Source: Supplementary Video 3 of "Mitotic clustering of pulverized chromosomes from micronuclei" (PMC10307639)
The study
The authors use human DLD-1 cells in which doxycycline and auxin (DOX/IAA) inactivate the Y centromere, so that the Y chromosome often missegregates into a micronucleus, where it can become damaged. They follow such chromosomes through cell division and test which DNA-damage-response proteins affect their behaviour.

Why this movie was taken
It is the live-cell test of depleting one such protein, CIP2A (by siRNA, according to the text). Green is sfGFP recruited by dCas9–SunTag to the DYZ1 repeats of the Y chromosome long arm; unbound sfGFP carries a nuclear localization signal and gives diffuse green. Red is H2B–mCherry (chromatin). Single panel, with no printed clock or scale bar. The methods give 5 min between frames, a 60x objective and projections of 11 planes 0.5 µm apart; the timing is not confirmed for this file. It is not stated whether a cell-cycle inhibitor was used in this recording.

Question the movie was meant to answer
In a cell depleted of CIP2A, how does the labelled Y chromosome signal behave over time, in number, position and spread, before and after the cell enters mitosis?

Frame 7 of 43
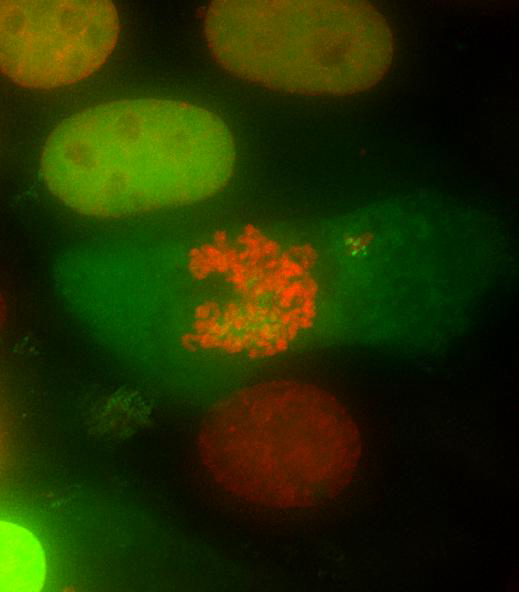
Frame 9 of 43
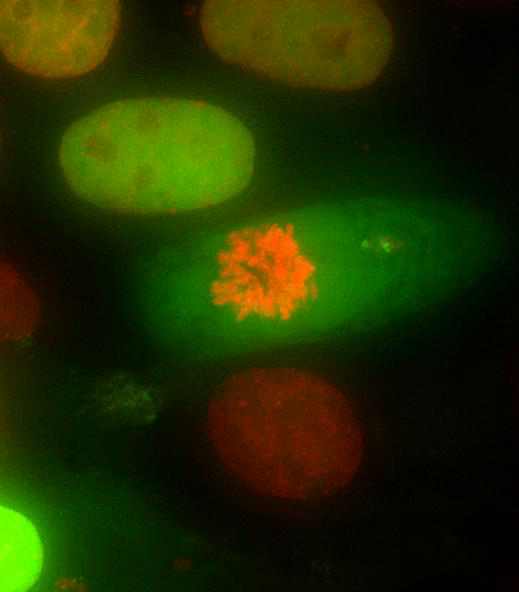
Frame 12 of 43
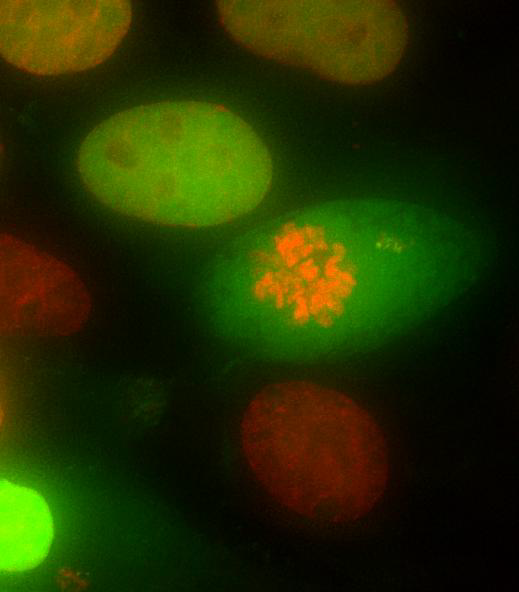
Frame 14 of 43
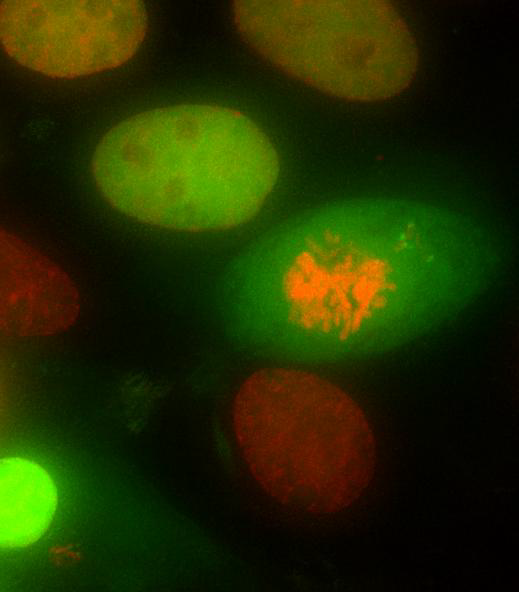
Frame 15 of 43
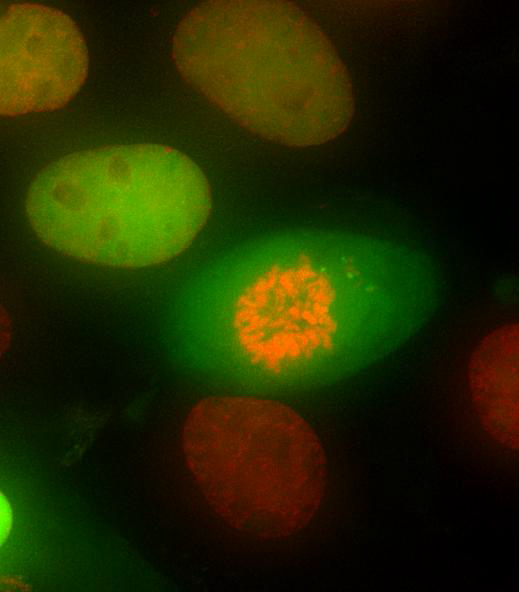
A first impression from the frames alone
The released Y material loosens late, well after its envelope opened, into three groups of DYZ1 foci. Seen: the DYZ1 foci lie apart from each other after frame 7 but stay one local patch until frame 13, then form a stretched string (14) and three groups (15) with little H2B-mCherry in the gaps. Established: CIP2A-TOPBP1 tethers broken DNA in mitosis. Inference: if lost tethering alone released the pieces, they should begin to part at envelope opening. A delay of several frames suggests a second hold (residual envelope, chromatin entanglement, a condensed chromatin link) or a later force such as microtubule contact or cytoplasmic flow. An unfolding DYZ1 array remains possible.

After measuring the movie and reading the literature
Y pieces spread late in one cell
In one cell depleted of the tether protein CIP2A, the labelled parts of a damaged Y chromosome stayed near each other for about seven frames after mitosis began and then spread about twofold as they neared the other chromosomes; one control cell also loosened late, though less and only near its division, so neither the cause nor a link to CIP2A is shown.

First, what cannot be shown. The idea that something held the broken Y together after its envelope opened needs 3D stacks, a whole-Y label, and envelope and spindle markers in many cells. The paper's files offer one depleted cell and one usable control cell, as projections.

In that one depleted cell (1 of 1), the DYZ1 foci do spread late. At a 6 sd threshold the farthest foci are 11-27 px apart in frames 7-13, then 38 and 52 px in frames 14-15; the detection-free radius rises from 5.7-10.6 to 14.6 and 18.6 px. Drift and brightness do not explain it. Frame 15 has four foci, the brightest at the rosette edge. H2B joins the upper groups; the path to the outer focus has an intermediate piece and dips to near background, so separate pieces or a thin thread both fit.

Several measurements cut against a strong reading. The H2B patch widens in frame 14 by only 0.6-2.0 px over its earlier maximum, a coarser measure shows no step, and frame 15 fails in 3 of 9 settings. Frame 13 spacing varies from 6 to 23 px with threshold. The rosette outline is narrowest in frame 14, so turning could mimic part of the spread.

The control narrows the claim further. Its DYZ1 signal is one spot in frames 7-16 and 18-20, but then splits and spans 24 px in frame 23, around division, before tightening to 12 px. Late loosening therefore also occurs with CIP2A present, though later and less. I had thought that the control compacts its Y chromatin and the depleted cell does not; the H2B patches largely overlap in size (8.6-12.1 and 11.1-13.3 px), so only the labelled array differs, which different breakage could cause.

The spread coincides with approach to the chromosomes: foci go from 63 to 11 px of the rosette over frames 11-17. A force or contact during approach is my best guess (45%), untested, and the paper's dispersion under nocodazole and Colcemid argues against a general need for microtubules. Projection is 28%, a stretched array 15%, a second hold 10%.

The source paper reports the dispersal, with this movie, as occurring 'upon mitotic entry'. None of the figures viewed plots its time course. The companion study could not be read. What is left as new is a timing detail in one cell, of low interest.

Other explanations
Turning or flattening of an already extended 3D patch in a projection (about 28%): for, the rosette outline is narrowest in frame 14 then widens, and 11 planes 0.5 um apart can hide depth; H2B barely widens in several settings. Against, new H2B dips and change from patch to bent string in one frame, and spread lasts over frames 14-17.
Stretching of one continuous Y or unfolded DYZ1 array (about 15%): for, H2B joins the upper groups and an intermediate piece leads to the outer focus; against, dips to about 2 sd of background; H2B cannot prove or exclude a thin thread.
True second hold such as residual envelope, entanglement or condensed chromatin (about 10%): for, spacing stays near the micronuclear 22 px in frames 7-12; against, the round H2B rim is gone by frame 7, untethered chromatin needs no hold to stay put (inference), and no marker tests it.
Drift, focus, bleaching or display artefact as whole cause (about 2%): checks speak against.

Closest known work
Nearest opened: PMC10307639, the source paper: same cell and same dispersal. Left over as new: only the late, stepwise timing in this one cell. 
PMC10937182 (review, passages opened): summarises Lin et al. and Trivedi et al. 2023 on CIP2A/TOPBP1 clustering; no delayed step in passages read. 
PMC7886193 (passages opened): Drosophila acentric sisters separate late through topoisomerase activity and microtubule plus-end forces; similar logic, but at anaphase and between sisters. 
PMC6051344 (passages opened): micronuclear chromatids misalign; fragment separation timing not seen in passages read. 
PMC9288427 (search summary only, not opened): CIP2A-TOPBP1 in mitosis. 
Trivedi et al. 2023 could not be read (id tried, PMC10424572, not in the collection), so a time course there is not excluded.

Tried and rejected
Failure to compact Y chromatin compared with control: tested, not supported; H2B patches are similar in size. Claim that the control stays one spot: narrowed, since it splits in frames 21-24. H2B as strong independent proof of the step: downgraded (the earlier frame 15 value in a check included rosette edge). Automatic tracking of the control spot failed from frame 17, so positions were set by eye for frames 18-24. A check returned nothing and was rerun as 41. Field jump, refocus, brightness and repeated frames as the cause: rejected. Counts in frames 4-5 include nuclear or halo detections and were not used. The first focus detection missed the fourth frame 15 focus (corrected). Foci cannot be followed reliably against the rosette from frame 18.

